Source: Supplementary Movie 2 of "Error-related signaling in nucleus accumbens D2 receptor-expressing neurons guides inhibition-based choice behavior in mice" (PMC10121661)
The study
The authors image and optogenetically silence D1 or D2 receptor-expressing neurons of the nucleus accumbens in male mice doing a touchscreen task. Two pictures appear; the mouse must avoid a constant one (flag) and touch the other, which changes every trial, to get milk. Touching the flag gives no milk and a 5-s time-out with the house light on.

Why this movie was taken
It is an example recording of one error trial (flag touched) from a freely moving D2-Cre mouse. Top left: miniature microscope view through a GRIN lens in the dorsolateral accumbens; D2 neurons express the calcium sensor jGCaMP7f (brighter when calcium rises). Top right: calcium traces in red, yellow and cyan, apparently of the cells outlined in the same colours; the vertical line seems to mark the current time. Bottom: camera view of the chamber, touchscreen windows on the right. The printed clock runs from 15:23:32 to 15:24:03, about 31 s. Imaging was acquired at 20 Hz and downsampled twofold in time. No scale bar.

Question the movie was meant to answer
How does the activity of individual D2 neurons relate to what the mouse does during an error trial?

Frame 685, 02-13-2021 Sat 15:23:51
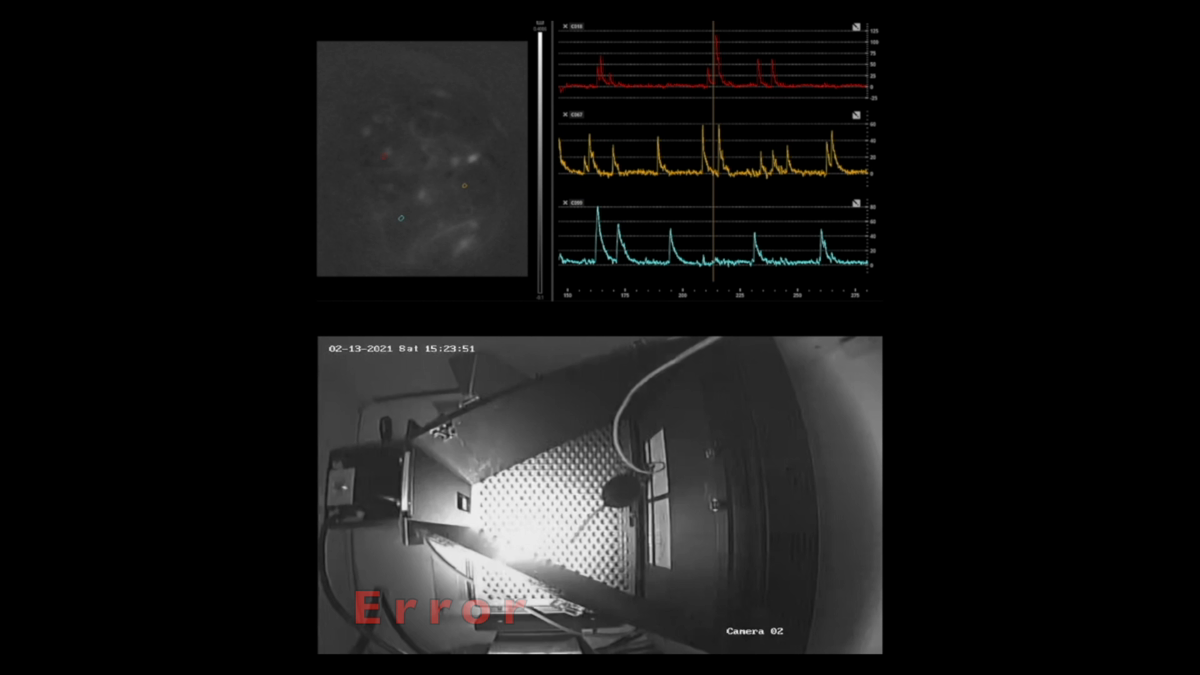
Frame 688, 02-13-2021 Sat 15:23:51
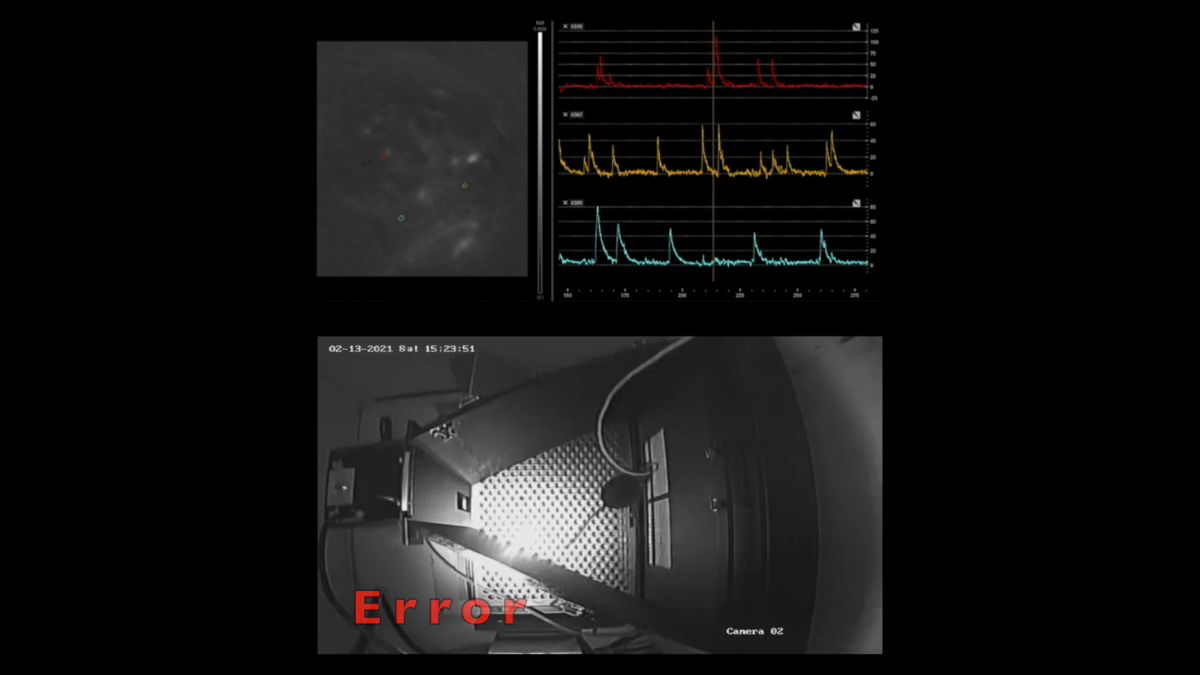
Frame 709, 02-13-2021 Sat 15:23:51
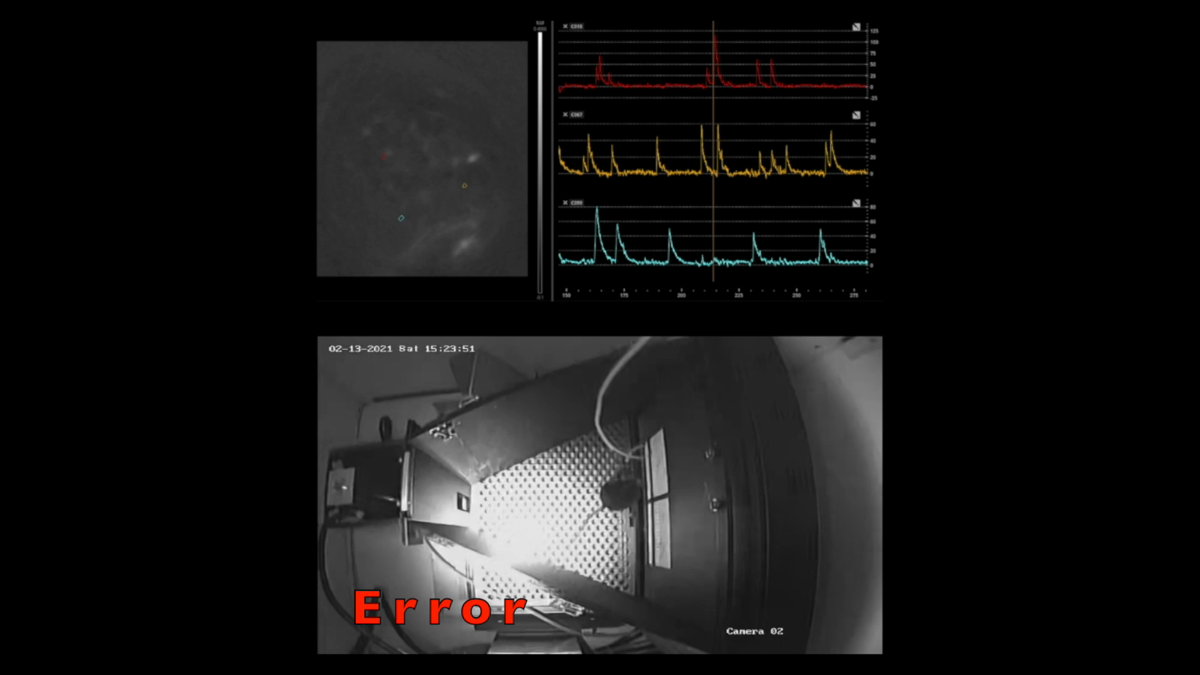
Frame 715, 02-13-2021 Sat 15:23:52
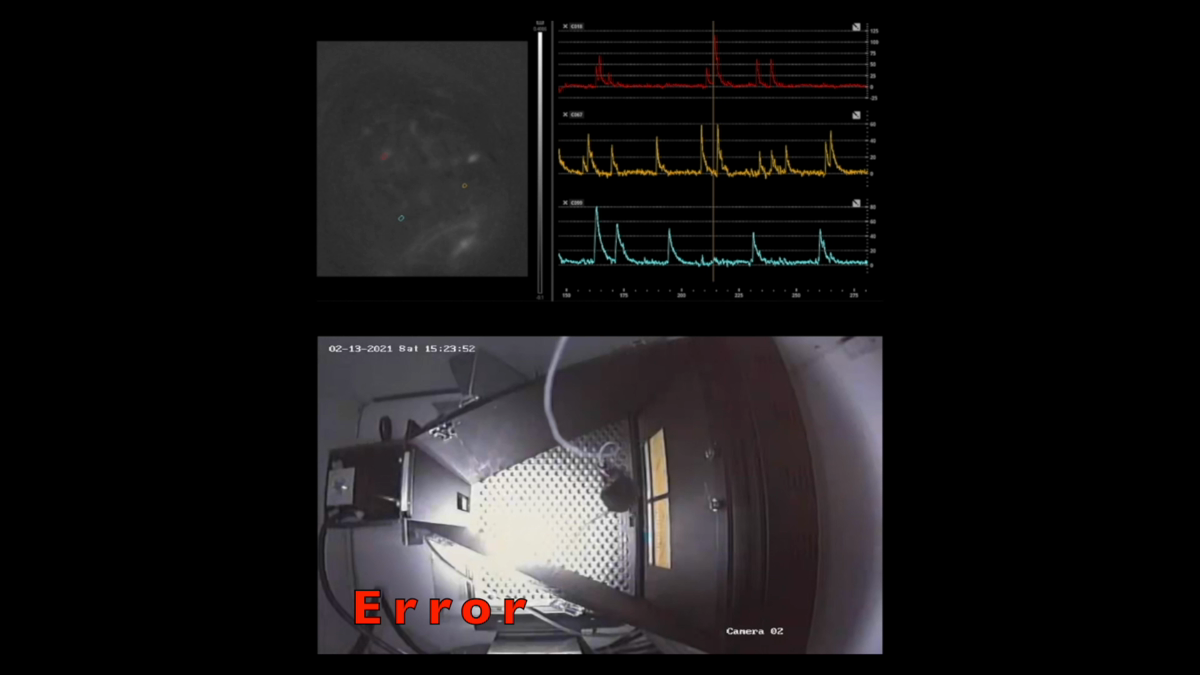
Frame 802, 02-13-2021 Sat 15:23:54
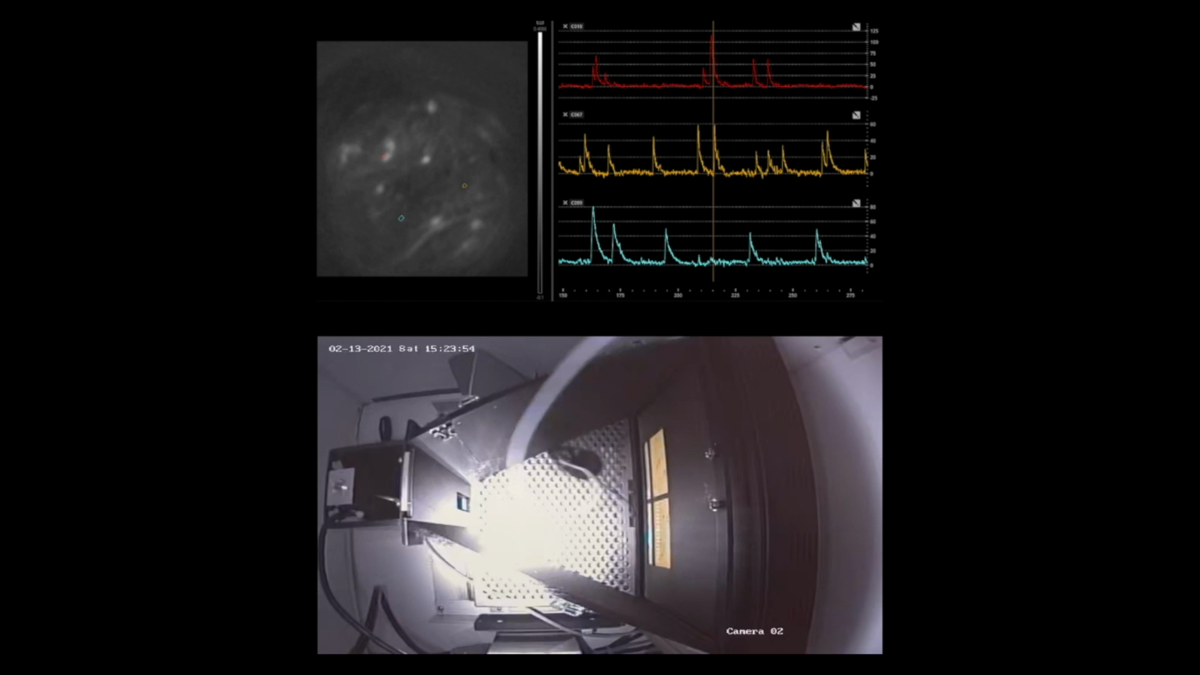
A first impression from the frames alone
Red-outlined D2 neuron bursts strongly about 1.1 s after error feedback, although it stayed silent through the correct trial. Seen: the largest red transient on display (about 110 units, against about 40 before the approach) starts about 1.1 s after the house light comes on. It follows visible head withdrawal by about 0.2 s and leads the body leaving the screen by about 1 s. From the earlier notes: the same cell stayed at baseline through approach, touch, turn and reward in the correct trial. Known: dopamine falls when an expected reward is missing, and D2 receptors are Gi-coupled, so a dip would relieve restraint. Inference: the burst could mark the flag choice for later avoidance. The smaller rise before the approach shows it is not a pure error cell. House light and a different turn are rival causes.

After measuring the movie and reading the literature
Brain cell fires after a wrong touch
One D2 neuron in a mouse's nucleus accumbens fires strongly after the one wrong screen touch on video and stays flat in the one rewarded trial on video, but the paper already plots this very event, and its timing differs by about 1.4 seconds between movie and figure.

What cannot be settled comes first. There is one error trial on video, no light-only trial and no dopamine measurement, so the cause of this burst is untested.

What is seen is clear. The accumbens neuron outlined in red fires after the mouse touches the wrong picture, in 1 of 1 error trial, and stays flat in 1 of 1 correct trial. The house light comes on at frame 679-681. In the raw microscope pixels the cell is flat then, rises at frame 715, 1.1 s later, and peaks a second after that, 55 grey levels over a noise of 0.6. The image does not brighten with the light. Other cells give clear events in the correct trial under the same measure.

The cell is not an error-only cell. It fires five seconds before the light, and the correct-trial movie shows an equally large burst at an earlier, unlabelled time.

The paper already plots this event. Laying the example cells of Figure 2c over the movies, with their layout fixed, reproduces Figure 2d with a mean correlation of 0.93 and 0.94; none of 1036 displaced layouts does so. The red cell is the purple trace. In the same field 31 of 72 bright spots rise only after the error and 6 only after the correct touch, a rough count that favours the error movie. The paper reports 51 of 194 D2 cells rising after errors, growth with training, variable single trials, a similar class in a second task, and worse next choices when D2 neurons are silenced after errors. The authors propose the dopamine dip themselves.

The check added a caution. The match holds only if the movie's calcium is moved later, by 1.4-1.6 s in the error movie and 1.8 s in the correct one. The figure puts the burst about 2.5 s after the response, the movie 1.1 s after the light. The two movies also disagree by about 4.5 s on when the same burst occurred, although missing frames could explain that. Which alignment is right cannot be told. The reported order, just after head withdrawal and a second before the body leaves, is true on screen but cannot bear weight: with the figure's timing the burst starts about when the body leaves.

So the observation stands, and the broad reading is the paper's headline. Error, light and turning away cannot be separated in this trial; reviewers raised the light and received a population argument. Nearest elsewhere, dorsal striatal indirect-pathway neurons respond to no-reward signals (PMC5786099). Nothing biological is left as new.

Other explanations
(a) Head withdrawal or turning away. For: the burst is within 1-2 s of both; with Fig. 2d timing the onset (about 2.5 s after the response, near frame 756) meets the body leaving. Against: flat during the turn of one correct trial, but that turn differs. Not separable here; about 0.25 as a contributor.
(b) House light. For: on just before the burst. Against: onset lags by 1.1-2.5 s; the authors told reviewers there was no significant change at time-out onset or offset. No light-only control; about 0.1.
(c) Chance firing of an often active cell. For: bursts at other times, n of 1 trial. Against: 31 of 72 spots error-only versus 6 correct-only. About 0.15 for this single event.
(d) Artefact or spillover. Against: rise local to the outline, annulus much smaller at onset, no brightening at light-on. About 0.03.

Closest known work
PMC10121661 (opened, the source): same cell, same trial, same claim. Nothing biological is left as new; only the timing mismatch is extra.
PMC5786099 (opened at passages), nearest other paper: dorsomedial striatum, head-fixed odour task, spikes; more indirect- than direct-pathway neurons respond rapidly to a light-signalled no-reward outcome. Same: D2-pathway cells excited by bad outcome. Differs: region, task, response within 0.5 s.
PMC9275008 (opening only, not opened): accumbens core D2 neurons control reversal learning.
PMC8483376 (opening only, not opened): model of dopamine-dip detection by D2 neurons.

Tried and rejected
Light leakage: field mean flat at light onset. Trace-only artefact: raw pixels give the burst. Spillover: annulus test. First outline location mixed three colours; redone per colour. Automatic body tracking failed in bright frames; movement read from crops.
Free pixel-by-pixel matching to Fig. 2d was ambiguous: green and orange had equal matches elsewhere at other lags, and the cyan cell also fitted the blue trace (r 0.90 at 2.0 s). The fixed-layout test with a null resolved the lag, placing blue at about (62,143), not at the cyan outline. Fig. 2d event times were read by eye and scaled by trial length, so the lag is good to a few tenths of a second.

